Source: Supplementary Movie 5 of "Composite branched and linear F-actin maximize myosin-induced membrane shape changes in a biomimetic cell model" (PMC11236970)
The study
The authors enclose purified actin, skeletal muscle myosin II and actin-nucleating proteins in giant lipid vesicles (liposomes; no living cells) to ask how the architecture of the actin layer under the membrane, branched (Arp2/3) or linear (mDia1), affects what happens when myosin is switched on.

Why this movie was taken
It is an example of the linear-actin condition, with membrane-anchored His-mDia1 (25 nM), profilin (0.1 µM) and no Arp2/3 or His-VCA. Myosin was held inactive with blebbistatin while actin polymerised (more than 10 min in the dark); 405 nm light, given at every frame, inactivates the blebbistatin. Spinning-disk confocal, focused on the liposome mid-plane. Three panels of the same field: Membrane (TopFluor lipid, grey), Actin (rhodamine-actin, grey), Overlay (membrane green, actin magenta). The liposome was made slightly deflated. Frames 6 s apart, printed clock 00:00 to 02:00 min:s. Scale bar 10 µm.

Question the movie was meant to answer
After light activation of myosin, does the actin distribution or the membrane outline change, and if so where and when?

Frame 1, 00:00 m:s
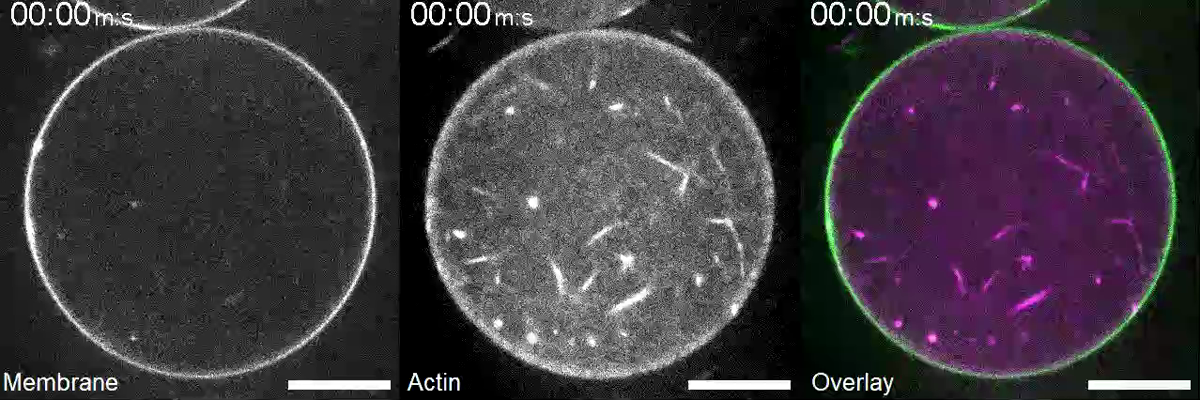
This is a cell-free model of the actomyosin cortex, in which a lipid vesicle about 34 µm across encloses actin, profilin and skeletal muscle myosin II. Membrane-anchored mDia1, a formin, nucleates filaments and stays on their growing barbed ends while profilin feeds it monomers, so it should build a linear, unbranched layer attached to the lipid mainly at filament ends. Myosin II forms bipolar filaments that slide actin filaments past one another. Blebbistatin has kept it in a weakly binding state, and 405 nm light now begins to release that block. The test is whether the motors then contract, detach or reorganise this layer, and whether the force bends the membrane.

At this starting point actin lines the whole membrane as a thin, nearly even shell, with no cap or gap. The lumen also holds diffuse actin, probably monomers and unresolved filaments, and scattered rods a few micrometres long that look like bundles. The compact spots could be bundles seen end-on or small clusters; one star-shaped focus suggests several bundles joined together. No crosslinker is listed, so myosin itself may hold them. The membrane is smooth and circular despite the slight deflation, so no deforming force is evident in this plane.

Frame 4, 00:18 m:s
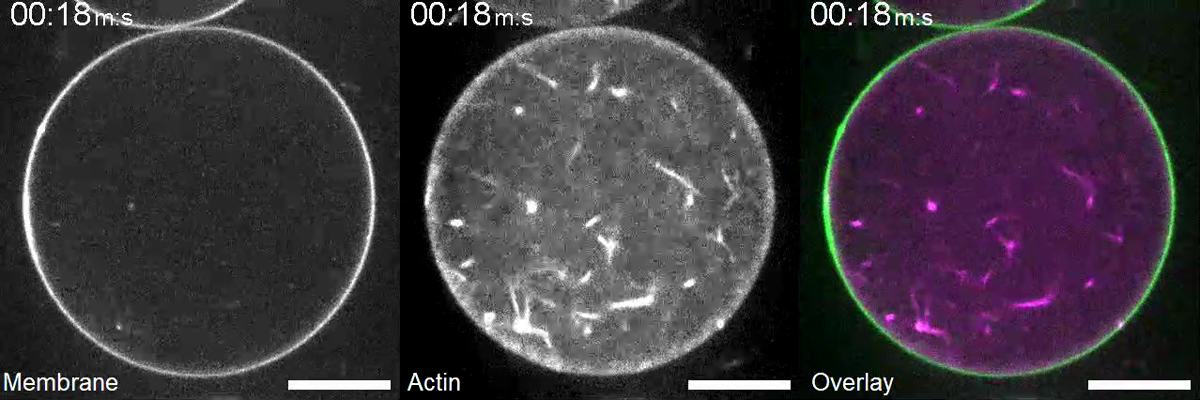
Myosin appears to be starting to pull on the actin, and the first clear rearrangement is in the bundles inside the lumen. For about 12 s the rods and foci mostly keep their places, with small shifts and bends. Between 12 and 18 s, a compact focus near the lower left membrane, which had only a short tail, becomes an aster with several micrometre-long arms. Faint curved strands appear beside it, where a bent bundle had been. Near the right membrane, a long thin bundle now looks kinked and broken up.

Activated myosin filaments walk toward barbed ends and can draw filaments into such foci, so the delay probably reflects time for enough motors to lose blebbistatin. Bundles tipping or drifting into the confocal plane could also explain some of the new arms.

Actin still lines the whole membrane, perhaps less evenly at the lower left, and the outline stays round. Any force is so far spent within the actin, without visibly bending the lipid.

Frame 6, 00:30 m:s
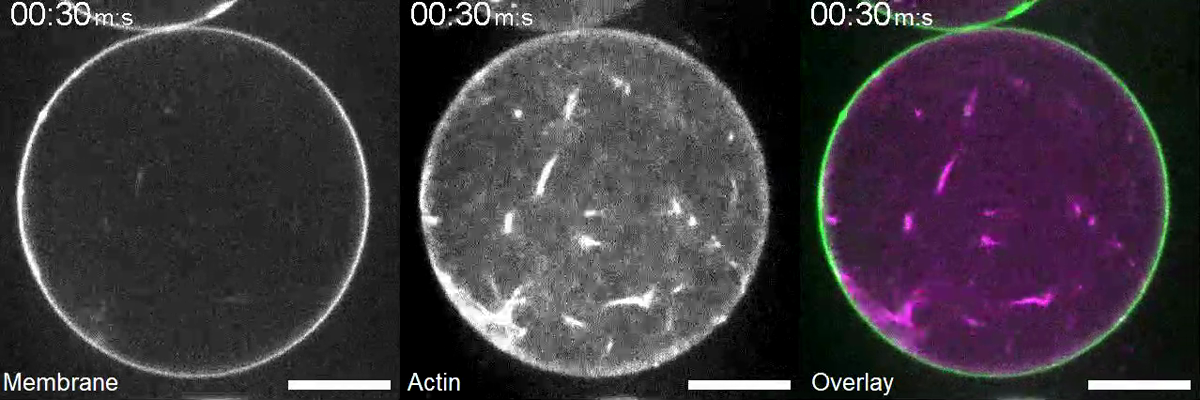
Myosin contraction now appears to involve the actin layer at the membrane, and it is strongly local. By 24 s, actin thickens along the lower left membrane and a hazy sheet joins it to the aster. By 30 s, aster and sheet have merged into a dense patch roughly 10 µm long and up to a few micrometres thick. The aster's long arms are reduced to short ones pointing into the lumen, and the curved strands beside it are gone, probably reeled in or moved out of focus.

New polymerisation is unlikely to build this in 12 s; motors gathering existing filaments fits better. Formin anchors can probably slide in the fluid lipid, letting cortical actin flow in from above and below this plane.

Most other lumen bundles only shift or turn, though one short rod reaches the left membrane. Actin still lines the rest of the membrane without a clear gap, and the lipid stays round even under the patch, so contraction reorganises actin without visible deformation.

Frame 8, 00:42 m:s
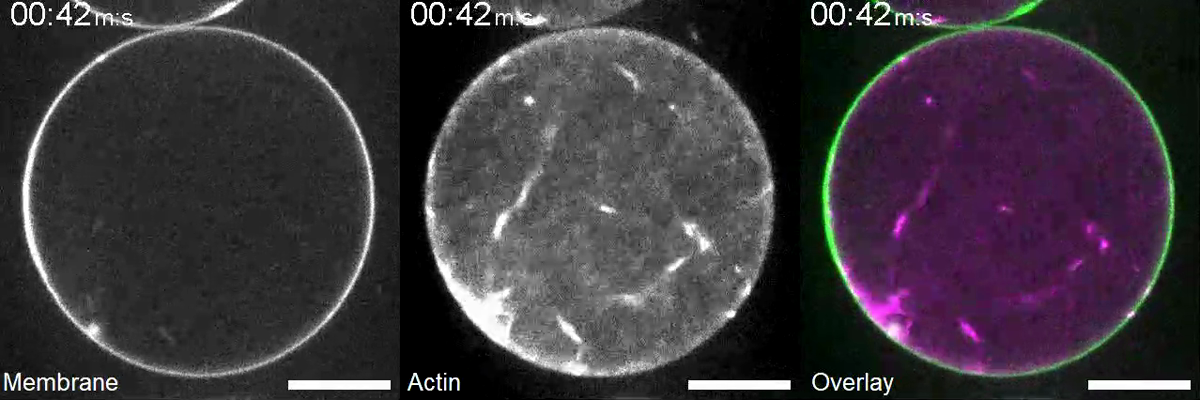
The contracting patch keeps condensing where it already sits, and a lipid spot now appears at its contact with the membrane. Between 30 and 42 s the actin at the lower left membrane becomes denser and its arms shorten to stubs. By 36 s the lipid spot shows at the patch, and by 42 s it is compact and bright, beside a small actin-poor pocket. A lipid speck had ridden in the core of the aster, about 2 µm inside the membrane, since before contraction began, and it vanished from there as the aster merged with the patch. Myosin therefore probably reeled the speck in with the actin, rather than pulling the membrane inward. The outline itself stays round.

In the lumen, the left-hand rods line up into one longer, fainter strand, and rods on the right link similarly, as expected if myosin tethers bundles. The star-shaped focus leaves the plane or is dispersed, while a lower bundle gains a thin link to the membrane. Bundle tilting could explain part of this. Actin still lines the rest of the membrane, so contraction has not stripped the layer.

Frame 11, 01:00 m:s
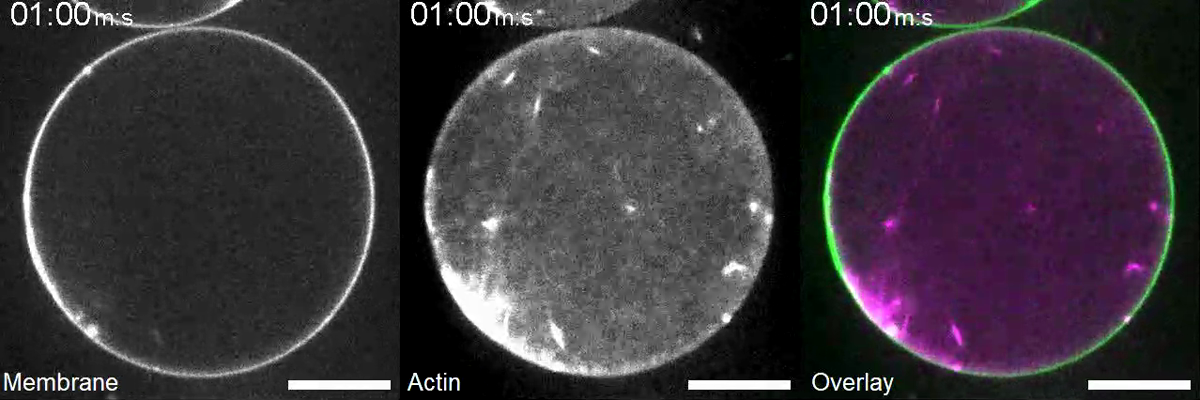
Myosin-driven rearrangement continues, and actin becomes concentrated at the membrane patch while mid-lumen strands disappear and the layer elsewhere begins to thin. The patch lengthens from about 11 to 15 µm, projects hazily inward and fills the actin-poor pocket. Meanwhile the layer loses roughly half its contrast at the far upper left and some at the upper right, and diffuse lumen actin dims by about 9%. The neighbouring vesicle's lumen does not dim, so actin is probably being drawn into the patch rather than bleached.

A second contraction appears at the right membrane, where a spot just inside the lumen closes on one at the lipid from about 2.9 to 1.5 µm after 48 s. Below it, the linked strand shortens to a compact, bent bundle about 3 µm closer to the membrane. The left strand thins, leaving a bright knot and, by 60 s, a separate rod higher up, so it may have ruptured under tension. The small central rod drifts about 2 µm rightward while shrinking, so tilt or flow also contributes.

A lipid spot at the upper left slides about 2 µm toward the patch after 48 s, having earlier drifted nearly 4 µm the other way; rotation of the shell could explain this as well as cortical flow. Within the patch a second lipid spot lies beside the first. The outline stays round.

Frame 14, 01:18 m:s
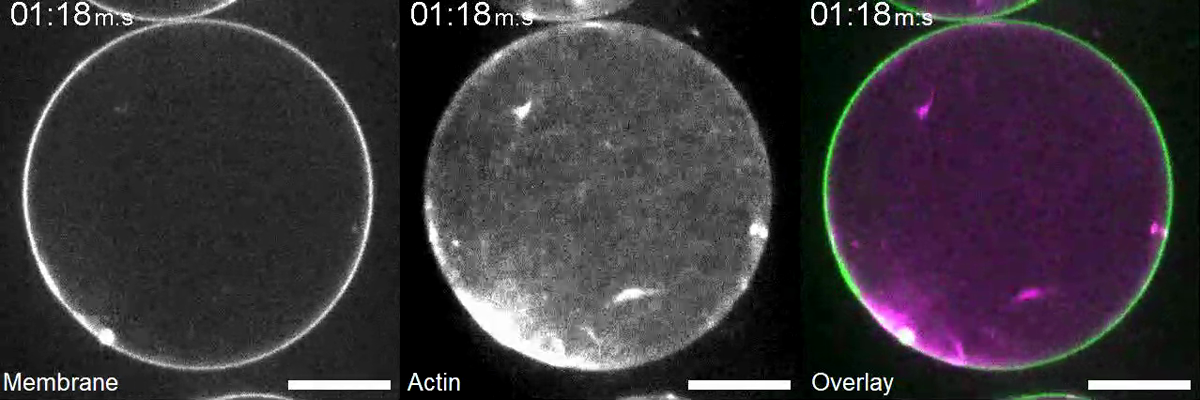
The actin patch now slides along the membrane toward the bottom almost as one piece, and it takes in a bundle lying in its path. Its lower end advances by about 4 µm, while its upper end retreats by about 3 µm, so most of the extension is movement rather than growth. The paired actin spots on the right membrane, now closed into one focus, move toward the bottom too, by about 2.5 µm. Rolling of the vesicle or its shell explains motion down both sides better than flow into the patch alone. The short rod on the patch's bottom flank is distinct at 01:06, shortens by 01:12 and is a stub within the bright actin by 01:18. The patch's inner edge becomes a diffuse haze, perhaps filaments not yet compacted.

Two lipid spots in the patch merge by 01:12 into one bright, round spot, which moves about 2 µm with the patch. Lipid signal along the left membrane above falls by roughly an eighth as that in the patch rises, so excess lipid or adherent vesicles may be swept into it; no invagination is visible.

In the lumen, the upper left rod condenses into a compact knot, consistent with contraction. The left knot and bent right-hand bundle fade, while a curved bundle appears low in the lumen, probably through movement across the focal plane. Cortical actin elsewhere is thinner, and the outline stays round.

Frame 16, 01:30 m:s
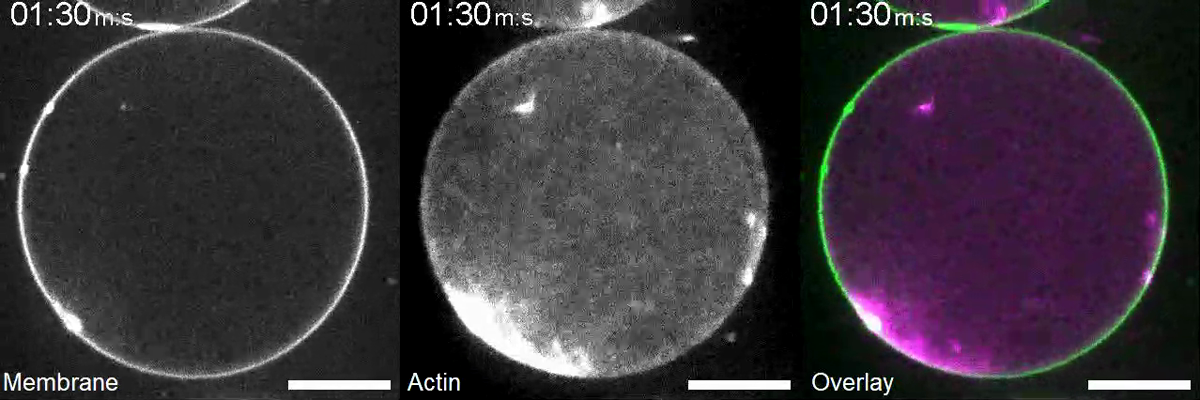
Myosin is compacting the patch into a dense actin cap while the actin layer around it fades. By 01:24 the bright actin layer on the left membrane above the patch has gone, after shifting down toward it, and by 01:30 the cap has a sharper inner edge with less haze. The layer at the upper right is now barely brighter than the lumen, and on the left it is well below its starting contrast, so the actin is becoming polarised; actin moving out of the focal plane may add to this.

A small rod near the bottom travels about 3 µm toward the cap, and the cap's lipid spot slides nearly 4 µm the same way along the membrane. The cap's upper end also moves up, by nearly 2 µm, and the actin focus on the right membrane rises by a similar distance. This reverses the preceding downward slide on both sides, so rolling of the vesicle or its contents fits better than flow into the cap.

A second, short actin segment appears along the right membrane by 01:24, so gathering is not confined to the cap. The curved lower bundle vanishes by 01:30, probably leaving the plane. One lipid spot appears at the upper left by 01:24 and another at the left by 01:30, without matching actin, while the outline stays round.

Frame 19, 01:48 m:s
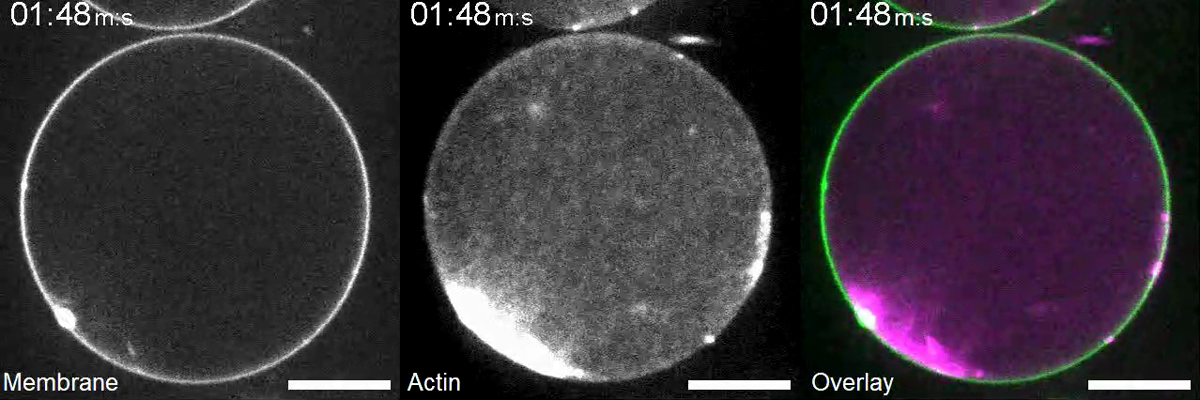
Myosin continues to compact actin within the existing cap, but the cap's reach along the membrane is nearly steady, at roughly 16–18 µm. The ragged gaps along its lower inner edge fill by 01:48, leaving a denser, smoother mass; display saturation prevents judging how much actin was added.

Secondary actin foci grow along the membrane. On the right, the two segments join into a continuous strip about 6 µm long lying against the lipid, probably as motors align formin-anchored filaments. At the lower right, a compact spot that sat there in the first minute and then faded brightens again, probably by returning to focus, while a new small spot appears at the upper right. The upper left knot fades, through loosening or movement out of focus.

The cap's lipid spot stays large and creeps only about 1 µm further along the membrane, so its earlier slide is ending. It makes a slight outward corner, about 0.3 µm high, possibly only an attached vesicle. By 01:42 a faint lipid streak accompanies an actin projection inside the cap, which could be trapped lipid or a small inward tube. Neither establishes myosin-driven bending, and the overall outline remains round.

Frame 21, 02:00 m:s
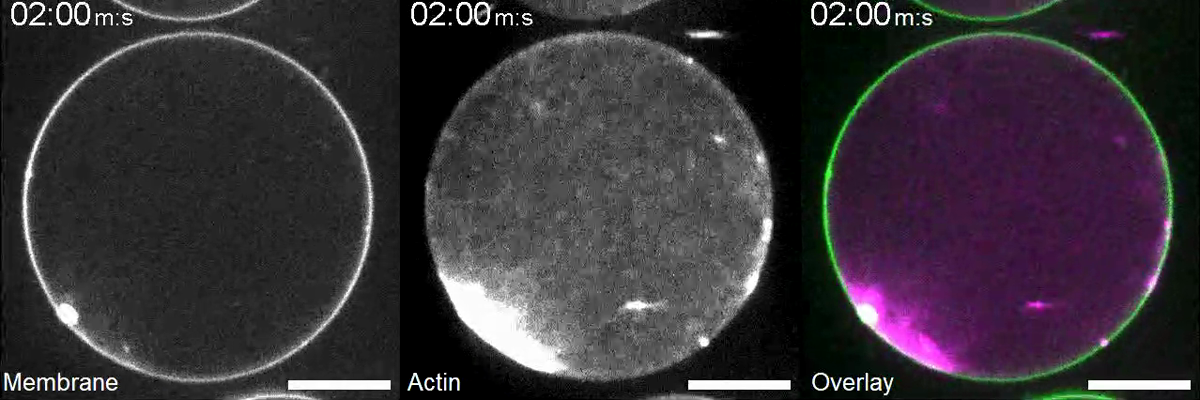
The actomyosin cap has largely finished condensing, and the remaining change combines slight shortening with a slow shared turn. The cap's lower end retreats from the bottom by about 2 µm while its upper end advances by only about 0.3 µm, so the cap becomes 1.5–2 µm shorter along the membrane. The right-hand strip, the lower right actin spot and the lipid spots in the cap and on the left all shift the same way around the vesicle, by about 0.3 to 2 µm. Motion in one sense all round fits rotation of the vesicle or its shell, while the unequal distances suggest that myosin is still drawing in the cap's lower end.

The right strip dims in its middle, so that join is not stable. In the lumen a sharp rod appears where a faint smear was, and the upper left knot brightens then fades; both probably tilt or drift through focus.

Over two minutes after myosin was released, actin collected into one large membrane-bound cap from about 24 s onward, and the layer elsewhere thinned. The lipid outline stays round, apart from the slight corner at the cap's lipid spot.

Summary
This vesicle is a minimal actomyosin cortex. Membrane-anchored mDia1 should build linear actin attached to the lipid, and myosin II can pull on that actin once 405 nm light removes the blebbistatin block. At 00:00 actin formed a nearly even shell, with scattered bundles in the lumen. Little changed until an aster formed beside the lower left membrane at about 00:18. By 00:24–00:30 the aster and nearby cortical actin had merged into a patch, which reached about 15 µm along the membrane by 01:00, took in an adjacent bundle (01:06–01:18) and became a dense cap by 01:30. After that its reach stayed at roughly 16–18 µm while its interior filled. Most lumen bundles vanished from this plane as the cap grew, diffuse lumen actin dimmed by about a fifth, and the layer on the left and upper right thinned strongly. Smaller foci formed at the right membrane from about 00:48. Motors probably slid formin-anchored filaments together over fluid lipid, so contraction redistributed actin without bending the vesicle. The cap and other membrane spots also slid back and forth together by several micrometres, which looks like rolling or rotation rather than flow into the cap.

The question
Actin distribution changes clearly. Lumen bundles reorganise from 00:18, and cortical actin becomes polarised into a lower left cap from 00:24–00:30 (compare 00:00, 00:30, 01:00 and 01:30), still present at 02:00. The membrane outline stays round, with elliptical distortion of about 0.1 µm or less. The only exception is a slight outward corner, about 0.3 µm, at the cap's lipid spot late in the movie, which an attached vesicle could explain. The movie therefore answers clearly what happens to actin in this plane, but only partly what happens to the membrane, because deformation above or below the plane would be missed. Alone it cannot prove that myosin caused the change, since light begins with the first frame. The paper's companion movies support that cause: in the myosin series (Movie 1), one vesicle under the same light, apparently the one without myosin, keeps its actin even, while the others contract to increasing degrees. A second mDia1 vesicle (Movie 4) also forms caps and stays round. In reconstituted droplet cortices, too, myosin-driven flow gathers an even shell into a polar cap [PMC3996625].

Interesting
First, the cap grew where a lumen aster met the cortex. A local focus may break the shell's symmetry by seeding contraction. I am moderately confident of the sequence but not of its cause; volumetric imaging with labelled myosin, across many vesicles, could test whether asters predict cap position.

Second, the cap's lipid spot probably began as a lipid speck carried in the aster's core from the first frame. It reached the membrane at about 00:36, merged with a second spot by 01:12 and stayed large and bright to the end, while lipid signal along the left membrane fell. Contraction may sweep up lipid debris, adherent vesicles or excess membrane. The merger is clear, its meaning uncertain. Labelled mDia1, photobleaching of the spot to test its continuity with the membrane, and super-resolution imaging could separate these.

Third, the neighbouring vesicle shows dense actin near the contact site only from 01:18 to 01:30; by 01:36 just small spots remain, and a gap has opened between the vesicles by 01:48. A contracting mass may have passed through this plane, so the movie does not show a lasting cap at the contact. Confidence is low; comparing touching and isolated vesicles in three dimensions, with and without 405 nm light, would test whether contact matters.

